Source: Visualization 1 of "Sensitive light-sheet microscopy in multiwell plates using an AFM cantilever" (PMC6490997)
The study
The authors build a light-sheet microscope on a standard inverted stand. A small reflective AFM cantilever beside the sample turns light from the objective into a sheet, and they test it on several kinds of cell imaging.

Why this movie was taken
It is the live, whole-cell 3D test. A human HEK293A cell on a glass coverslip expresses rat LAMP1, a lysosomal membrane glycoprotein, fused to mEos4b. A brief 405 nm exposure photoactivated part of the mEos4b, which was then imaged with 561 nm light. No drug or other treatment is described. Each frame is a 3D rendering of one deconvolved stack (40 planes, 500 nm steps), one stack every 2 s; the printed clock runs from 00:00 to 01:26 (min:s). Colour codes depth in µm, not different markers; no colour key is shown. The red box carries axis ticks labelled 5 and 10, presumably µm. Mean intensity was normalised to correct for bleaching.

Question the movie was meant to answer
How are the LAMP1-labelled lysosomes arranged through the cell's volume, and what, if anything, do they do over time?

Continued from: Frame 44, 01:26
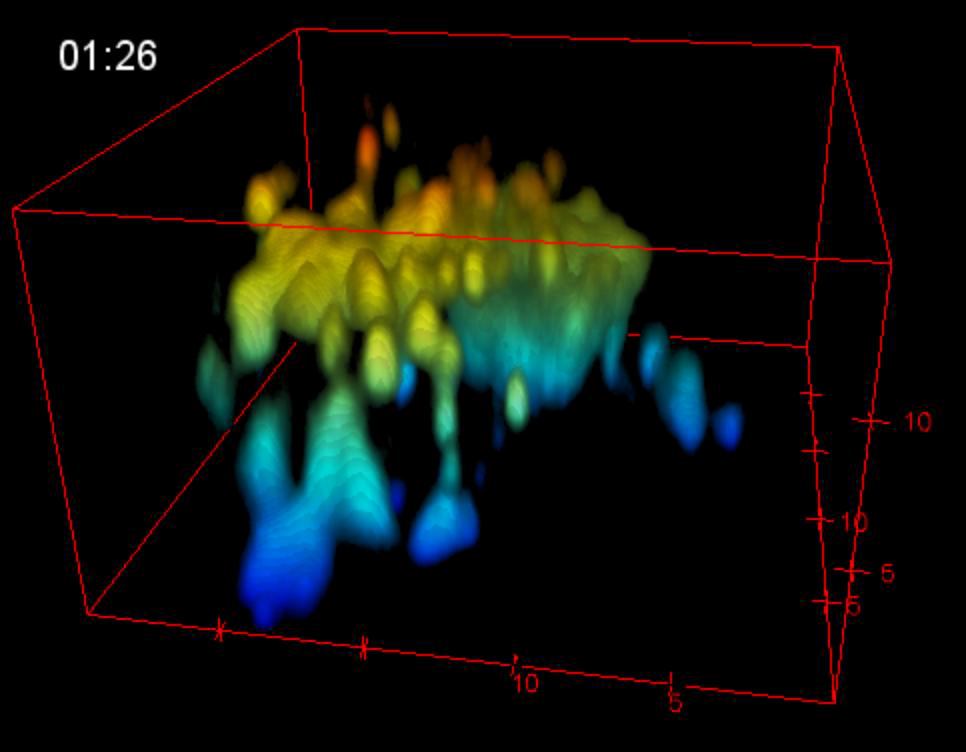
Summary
Lysosomes and late endosomes, both marked by LAMP1, digest cargo delivered by fusion. In other cells, motors and tethers divide them between a crowded perinuclear pool and a mobile periphery. This untreated cell holds most of its LAMP1 compartments in one broad mass, probably the perinuclear pool, with columns and small clusters reaching the opposite depth end (00:00). The mass keeps its place for 86 s while individual members drift at about 0.1 µm/s, slower than the roughly 0.6 µm/s median of active lysosome transport elsewhere (PMC3908945).

Contacts form and break within seconds. The near-face body is two-lobed at 00:40, round from 00:46, in a saddle with a neighbour at 00:58, and separate again by 01:12. Two columns lose or nearly lose their links to the mass by 00:32 and regain them by 00:40. The deep pair joins at 00:18, largely parts by 00:40 and rejoins by 00:50. One carrier makes a likely motor run, about 2 µm between 01:16 and 01:22. Reversible apposition explains most contacts better than completed fusion. Two changes last: the outermost column comes apart (00:42–00:52), and bodies gather around the isolated lateral one (01:04–01:14) and stay.

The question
The movie answers it partly. The arrangement is clear at coarse scale: a dense, uneven mass, columns reaching the opposite depth end, and sparse separate bodies, broadly preserved at 00:00, 00:50 and 01:26. Within it, compartments drift, pair and part (00:28, 00:40, 01:12), with one likely run (01:16–01:22). The margins are remodelled: the outermost column's share of signal falls from about 5% to under 2%, while the lateral flank rises from about 3.4% (00:58) to 5.6% (01:26). No flow of the pool as a whole is demonstrated.

The movie cannot place this pattern relative to nucleus, cell edge or microtubules, which are unlabelled. Axial blur makes stacked organelles resemble columns, and 2 s sampling loses fast carriers. Fusion, fission and true contact are unproven, and only photoconverted LAMP1 is seen, in one cell.

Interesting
1. A small body beneath the mass stays within about half a micrometre of one place at 00:28, 00:50, 01:14 and 01:26 while its neighbours rearrange. It may be tethered to the ER, as SNX19 does for endolysosomes in other cells (PMC8316374), or simply paused. I am fairly sure of the position, less of its identity throughout. Co-image ER and microtubules, then disrupt each.

2. A small carrier leaves the flank facing the isolated lateral body at 00:12–00:14 and fades. From 01:04 more bodies appear along the same gap, and this time they remain to 01:26. This could be repeated outward delivery along a shared track. Confidence is moderate for the lasting gain and low for its direction. Image faster with labelled microtubules, and deplete Arl8 or kinesin-1.

3. The columns part and reconnect repeatedly, and share a deep outline at 01:26. They may be a site of organelle exchange, or just overlap; confidence is low. Photoconvert one column and follow LAMP1 transfer, with a lumenal dye for content mixing and better axial resolution.

